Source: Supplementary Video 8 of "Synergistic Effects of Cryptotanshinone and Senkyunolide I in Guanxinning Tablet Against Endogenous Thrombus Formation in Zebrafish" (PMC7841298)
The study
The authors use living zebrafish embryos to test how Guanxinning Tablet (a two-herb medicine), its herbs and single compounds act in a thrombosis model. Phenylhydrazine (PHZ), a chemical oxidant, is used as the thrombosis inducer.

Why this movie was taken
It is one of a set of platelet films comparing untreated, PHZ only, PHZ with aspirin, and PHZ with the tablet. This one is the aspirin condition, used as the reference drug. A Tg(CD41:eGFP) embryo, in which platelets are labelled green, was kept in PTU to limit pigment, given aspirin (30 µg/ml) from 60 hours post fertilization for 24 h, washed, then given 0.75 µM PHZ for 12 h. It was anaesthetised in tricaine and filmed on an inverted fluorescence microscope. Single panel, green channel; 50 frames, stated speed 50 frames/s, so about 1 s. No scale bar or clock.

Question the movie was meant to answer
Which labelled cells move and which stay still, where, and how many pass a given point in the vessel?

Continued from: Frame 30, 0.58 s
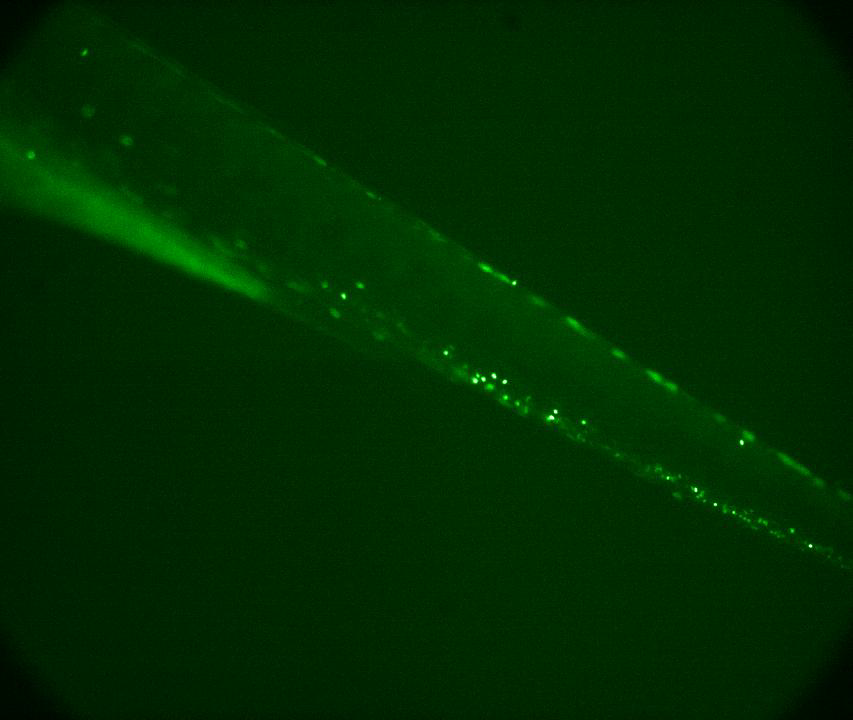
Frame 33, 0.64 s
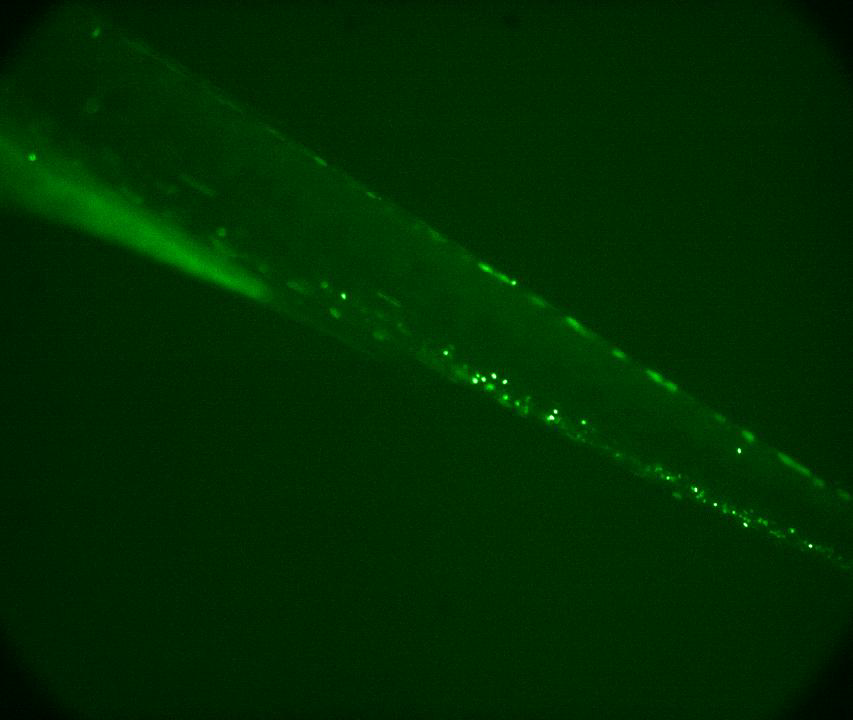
The heart sends another systolic push down the aorta, probably reaching the upstream stretch slightly first. The dim headward cell becomes a streak at 0.62 s, while the thrombocyte past the yolk extension tip only begins to lengthen and streaks fully at 0.64 s. That upstroke again follows the last by about 0.12 s.

The round cell long held still nearer the head now dims and slides dorsally, so my suggestion of possible adhesion is weakened; it was probably paused in slow flow and is entering an intersegmental vessel. The cell already climbing there continues at a fairly even pace.

The creeping dorsal cell moves steadily ventrally, strengthening the intersegmental-vein reading. The cell that reached the dorsal margin has not moved on, so pause and adhesion both remain possible.

The plexus cell keeps returning headward. Near the tail tip, a bright cell, perhaps the one lost among its neighbours, reappears and slows as it edges headward. The ventral clusters stay fixed.

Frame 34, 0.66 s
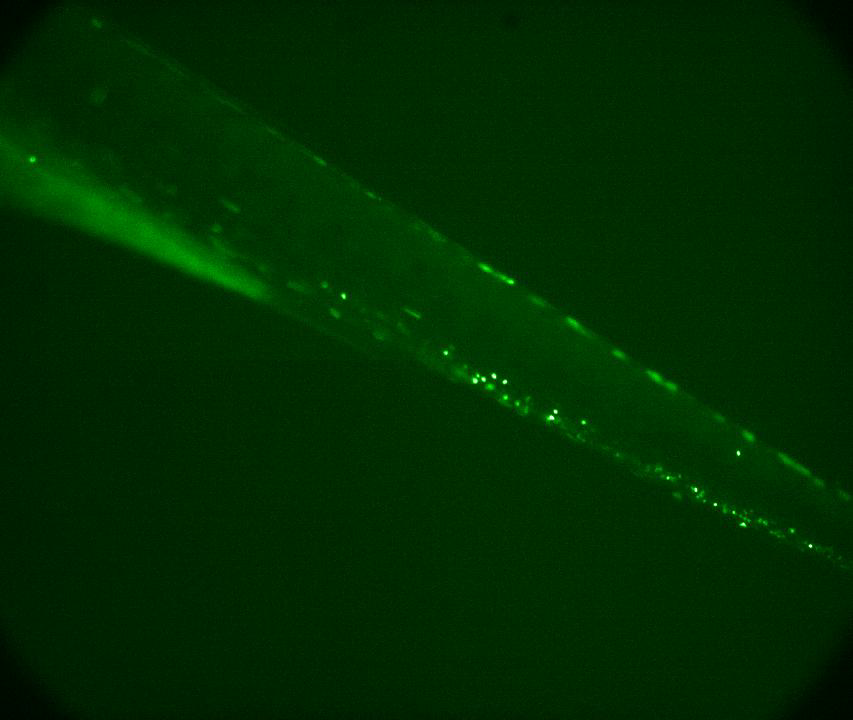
The systolic push has already peaked and is fading, first in the upstream aorta. The streak of the headward thrombocyte shortens to roughly half, while that of the cell past the yolk extension tip shortens by only about a quarter. Both cells still move tailward and look sharper as they slow. This staggered decline fits the earlier hint that the pulse travels down the aorta, although two frames cannot give its speed.

The side branches near the head keep flowing. The climbing cell reaches the dorsal margin and lengthens, probably as it turns into the longitudinal vessel. The large, dim cell below it, probably the one that had long been still, rises dorsally again, which further argues against firm adhesion.

Venous return continues: the plexus cell steps headward beside the yolk extension, the tail-tip cell edges headward, and the cell in the probable intersegmental vein descends slightly. The ventral clusters stay fixed through another pulse.

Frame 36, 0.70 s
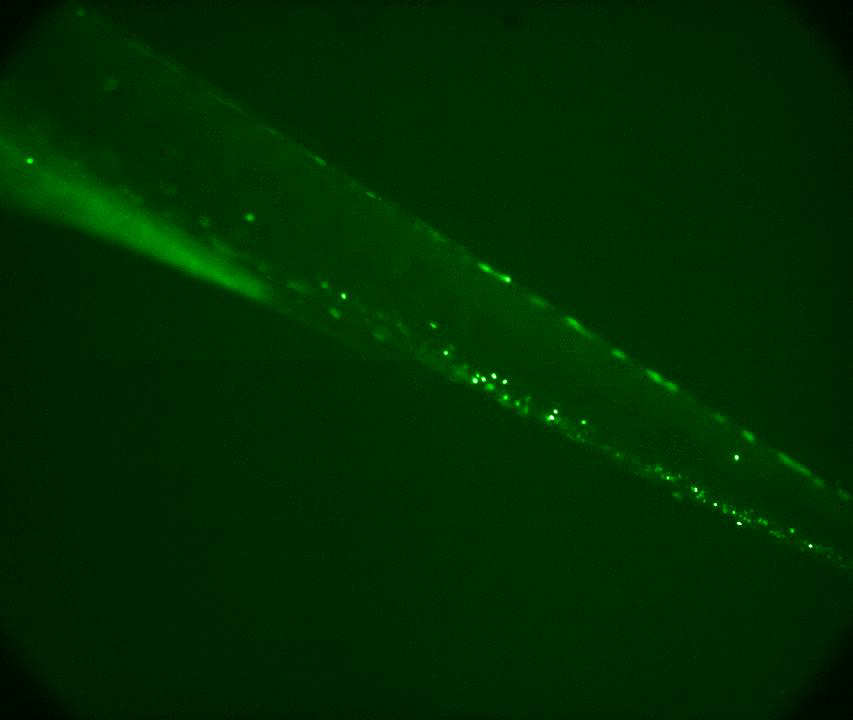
The aorta relaxes toward diastole, and the slowdown again appears further advanced upstream. The headward thrombocyte rounds up as its tailward steps fall by about half, while the one beyond the yolk extension tip loses only about a third. This repeated stagger supports a pulse travelling down the vessel, although differences in local vessel width or position across the lumen could also contribute.

Flow along the back becomes clearer. Nearer the head, the cell that climbed the intersegmental vessel now moves headward along the dorsal margin, confirming its turn into the probable longitudinal vessel. Farther tailward, the cell that had paused at this margin edges slightly headward in both steps. That argues against firm adhesion there, though the shift is small. Below, the large, dim cell keeps rising, and the cell in the probable intersegmental vein keeps descending.

The plexus cell returns headward at an even pace as the aorta slows, consistent with damped venous flow. The ventral clusters remain fixed.

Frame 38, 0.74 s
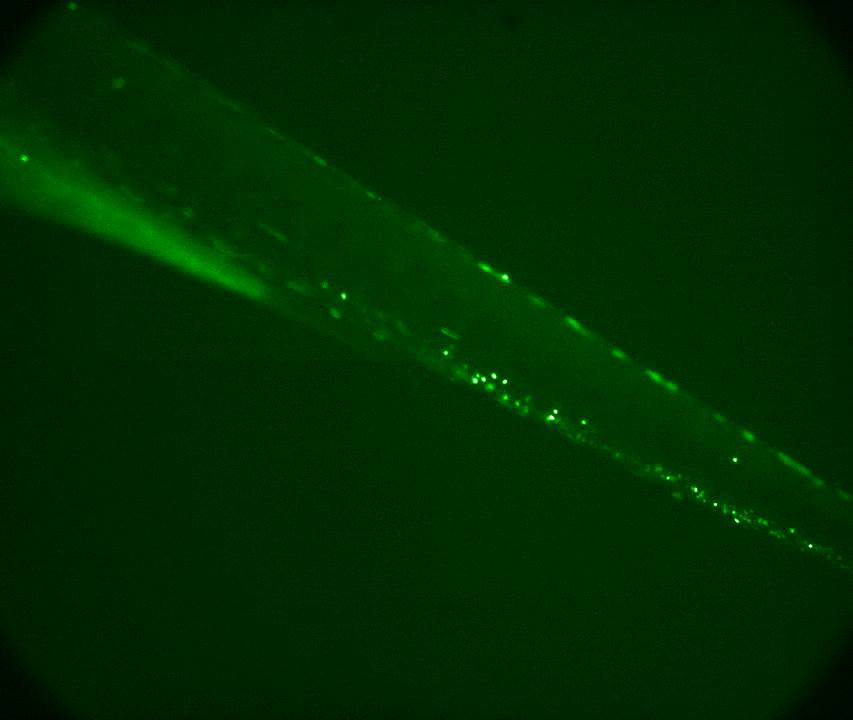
The heart bottoms out in diastole and then launches another systolic push. Both followed aortic thrombocytes are spots making short tailward steps at 0.72 s, then streak tailward together at 0.74 s. The upstroke again falls 0.10 to 0.12 s after the last, so the rhythm stays regular through several beats. The upstream streak is longer, as expected if the pulse arrives there first, but a wider or more central path would do the same.

Flow outside the aorta remains smoother. The plexus cell moves headward in even steps, and the bright cell beside the yolk extension now edges headward, probably having joined the venous return. The large, dim cell near the head moves obliquely, tailward and dorsally relative to the body axis, as expected in a slanted intersegmental vessel.

Along the back, both labelled cells continue headward, the tailward one only slightly, further weakening the idea of adhesion. The cell in the probable intersegmental vein keeps descending. The ventral clusters stay fixed.

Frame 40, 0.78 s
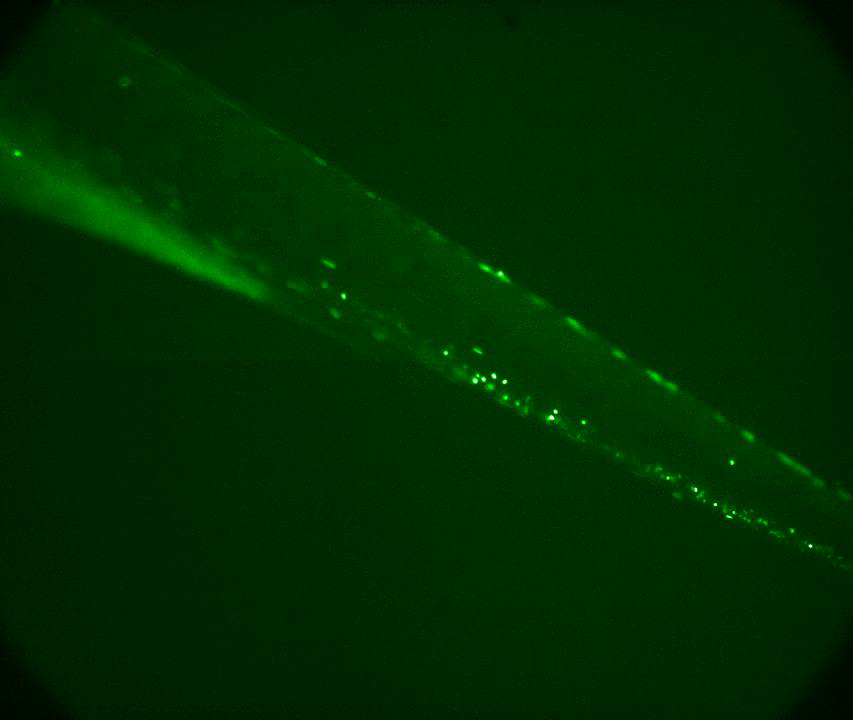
The systolic push is fading along the aorta, and this time the order of slowing is reversed. The thrombocyte beyond the yolk extension tip already has a shorter streak at 0.76 s, while the upstream one keeps its full length until then and roughly halves by 0.78 s. That weakens my reading of a pulse visibly travelling tailward; local vessel width or each cell's position across the lumen could explain the staggers. The upstream cell still covers nearly twice the distance, perhaps because side branches have drawn off flow before the downstream stretch.

Return flow continues: the plexus cell, the bright cell beside the yolk extension and the tail-tip cell all move headward. Along the back, the headward cell reaches the edge of the field, where it is only partly visible, while the tailward one creeps headward again, so it is not firmly adherent. The cell in the probable intersegmental vein descends, and the large, dim cell keeps approaching the dorsal margin along its slanted path. The ventral clusters remain fixed.

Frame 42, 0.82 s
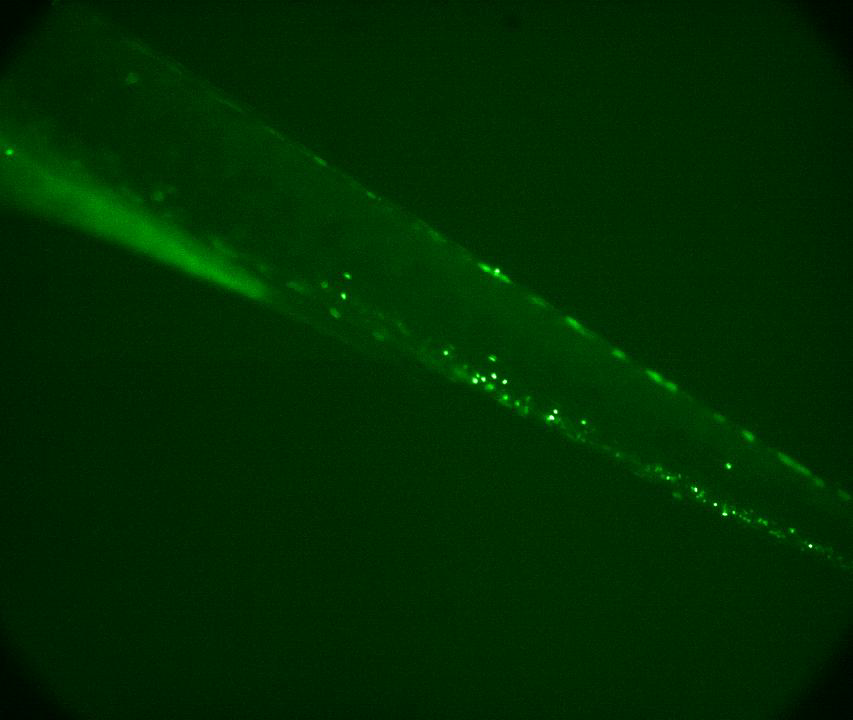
The aorta settles into diastole, with the upstream and downstream stretches now slowing together. Both followed thrombocytes compact to near-spots, and their last tailward steps are about a fifth and a tenth shorter, respectively, than the ones before. No clear stagger appears, which further weakens the travelling-pulse reading.

Outside the aorta, drainage mostly continues through this lull. The plexus cell and the bright cell beside the yolk extension keep moving headward in nearly even steps. The tail-tip cell advances at 0.80 s, then compacts and all but stops against a dim fixed neighbour; a pause in slow flow, brief contact, adhesion and overlap all remain possible.

The large, dim cell is still nearing the dorsal margin as it drifts tailward, so it is probably climbing a slanted intersegmental vessel. The tailward cell along the back creeps headward, and the probable intersegmental-vein cell descends. The ventral clusters remain fixed.

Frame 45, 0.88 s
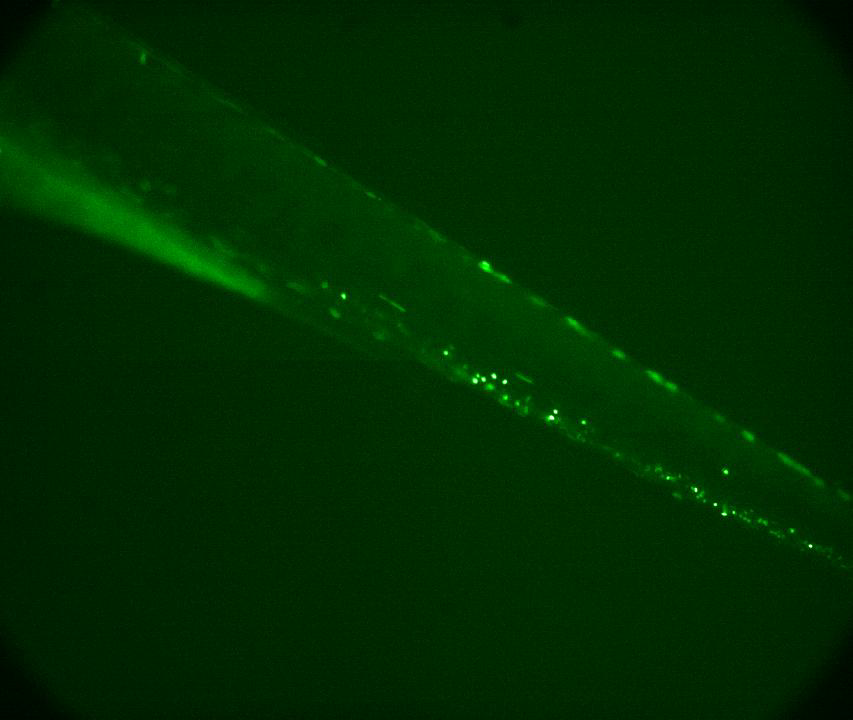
The heart drives another systolic push into the aorta, about 0.12 s after the last upstroke by the nominal clock. Both followed thrombocytes barely advance until 0.84 s, then streak tailward together at 0.86 s, again with no visible delay downstream. By 0.88 s the upstream streak has lengthened by a third to a half, while the downstream one stays roughly the same, which fits slower flow there because of side branches or a path nearer the wall.

The pulse now shows in smaller vessels too. The large, dim cell nearer the head elongates and climbs with growing steps to just below the dorsal margin, supporting an intersegmental vessel. Along the back, the creeping cell slides headward past a fixed spot, also with growing steps, so firm adhesion there is now very unlikely.

Venous return is uneven. The plexus cell moves headward evenly, and the bright cell beside the yolk extension slips out at the edge of the field. The returning tail-tip cell, in contrast, stays exactly where it stopped through this push, so it is lodged, adherent or in a channel the pulse does not reach. The probable intersegmental-vein cell descends. The ventral clusters remain fixed.

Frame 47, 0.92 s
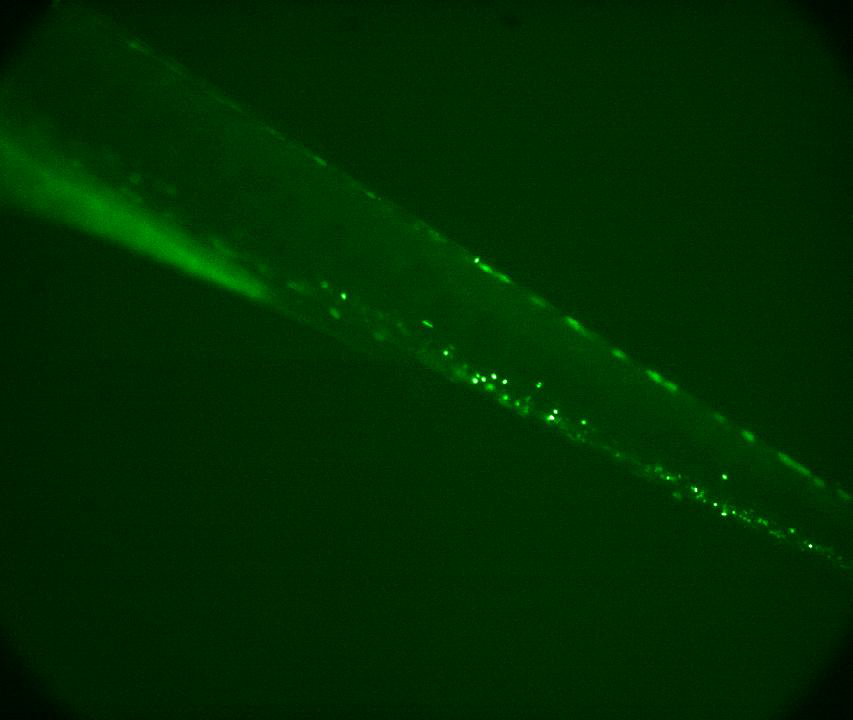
The systolic push is fading, and the two followed aortic thrombocytes slow unequally. The upstream streak shrinks as its tailward step roughly halves, whereas the downstream cell takes one short step and then almost stops. At 0.92 s its compact image tilts off the aortic axis, so it may be at a side-branch opening, as with the earlier cell that paused before turning dorsally. A diastolic pause or brief wall contact is also possible, and one nearly motionless step cannot establish adhesion.

Flow along the back remains open. Nearer the head, the large, dim cell reaches the dorsal margin and now lies along it, shifting headward, so it has probably entered the longitudinal vessel. Farther tailward, the creeping cell moves headward clear of the fixed spot, though in shorter steps than during the push.

The probable intersegmental-vein cell descends slightly, and the plexus cell continues headward above the yolk extension. The returning tail-tip cell still has not moved on from among its fixed neighbours. The ventral clusters remain fixed, their identity still unresolved.

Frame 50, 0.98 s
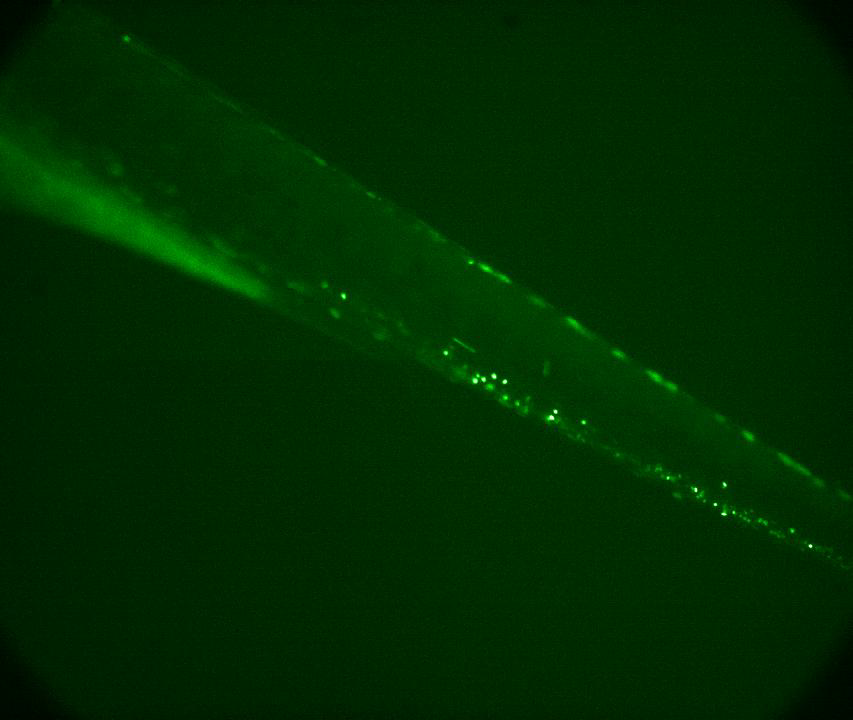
The heart begins another systolic push, again about 0.12 s after the last. The upstream aortic thrombocyte makes two short tailward steps, then becomes a long streak at 0.98 s. The downstream cell that had almost stopped was not adherent. It climbs dorsally away from the aortic line with growing steps and streaks upward with the same push, so it was probably turning into an intersegmental artery.

Drainage also continues. The probable intersegmental-vein cell descends evenly toward the ventral vessels, and the plexus cell moves headward with lengthening steps. Along the back, the headward cell slows and compacts in diastole, while the tailward one shifts headward and slightly ventrally, perhaps starting into an intersegmental vein.

Across the movie, labelled cells therefore pass through arteries, side branches and veins, with no visible blockage of the arteries and branches. The exception is the returning cell near the tail tip, which has held still among the fixed ventral cells since about 0.80 s, for about one and a half beats. The ventral clusters never move, but whether they are resident, adherent or clotted stays open, and this embryo alone cannot credit aspirin for the flow.

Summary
The heart of this PHZ-treated, aspirin-pretreated embryo drives labelled thrombocytes through a trunk circuit of arteries, side branches and veins. Aortic cells move tailward in bursts, streaking in systole (0.30, 0.74 and 0.98 s) and compacting in diastole. Upstrokes come about every 0.12 s by the nominal clock, or roughly 500 beats per minute. Anaesthetised embryos of two to four days beat at about 130 to 135 per minute in other work (PMC13498993), so the clock probably runs three to four times too fast. Four cells leave the aortic line, probably into intersegmental arteries. One turns at about 0.34 s and reaches the dorsal margin by 0.56 s, one stops at 0.30 s and climbs only from about 0.62 s, one arrives at about 0.42 s and climbs at once, and one turns from 0.92 s. A dorsal cell creeps headward until about 0.34 s, curls back and descends a probable intersegmental vein. Venous return is smoother: one cell enters the haematopoietic tissue at about 0.22 s and travels headward past the yolk extension. Another returns from the tail tip from 0.26 s but stops among fixed ventral cells at about 0.80 s and stays there to the end. The dense ventral cells hold their positions throughout about eight beats. The paused cells near the aorta were not firmly adherent, and the early idea that the pulse visibly travels down the aorta did not hold up.

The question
The movie answers this partly. It clearly separates moving from still cells: labelled cells move in the aorta, side branches, dorsal longitudinal vessel and venous bed, while the ventral haematopoietic clusters stay fixed (compare 0.00 with 0.98 s). At the stretch of aorta above the headward end of those clusters, I count three passing cells, shown as streaks at 0.30, 0.74 and 0.98 s. Three is a minimum, because fast or out-of-focus cells can smear beyond detection, and the doubtful clock prevents a reliable rate per second. The untreated film of this set also shows ventral tail cells that never move, so stillness there is not by itself a sign of PHZ clotting. About eight moving cells are detectable at once here, against about eleven untreated and one with PHZ alone, where that cell still completes an artery-to-vein loop. With one fish per condition and different fields and brightness, this fits preserved flow but cannot credit aspirin, nor tell resident from adherent or clotted cells.

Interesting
1. Four of five cells seen on the aortic line leave by side branches, and three nearly stop first, one for about two and a half beats (0.30 to 0.60 s). Thrombocytes travelling near the wall might enter branches preferentially and linger at their mouths. The turns are fairly certain, but the preference is speculative, since slow cells near the wall are also the easiest to see. Counting thrombocytes and red cells at the same branch points, with labelled endothelium, would test it.

2. A labelled cell in the dorsal vessel slows, hooks back at about 0.34 s and speeds up as it descends. It probably turned into an intersegmental vein where slow streams meet, a place where sluggish flow could favour clotting. I am fairly sure of the path, less of the cause. Longer imaging with tracer beads, with and without PHZ, would map flow there.

3. A returning cell passes several fixed ventral cells near the tail, so a channel beside them is open, and then stops beside a dim fixed one at 0.80 s. This is the one visible arrest of a flowing cell in the ventral bed. Normal lodging in the haematopoietic tissue, adhesion and a pause in slow flow all fit, because the movie ends about one and a half beats later. Longer confocal imaging with an endothelial reporter and fibrin labelling, in the same fish before and after PHZ, would distinguish these.

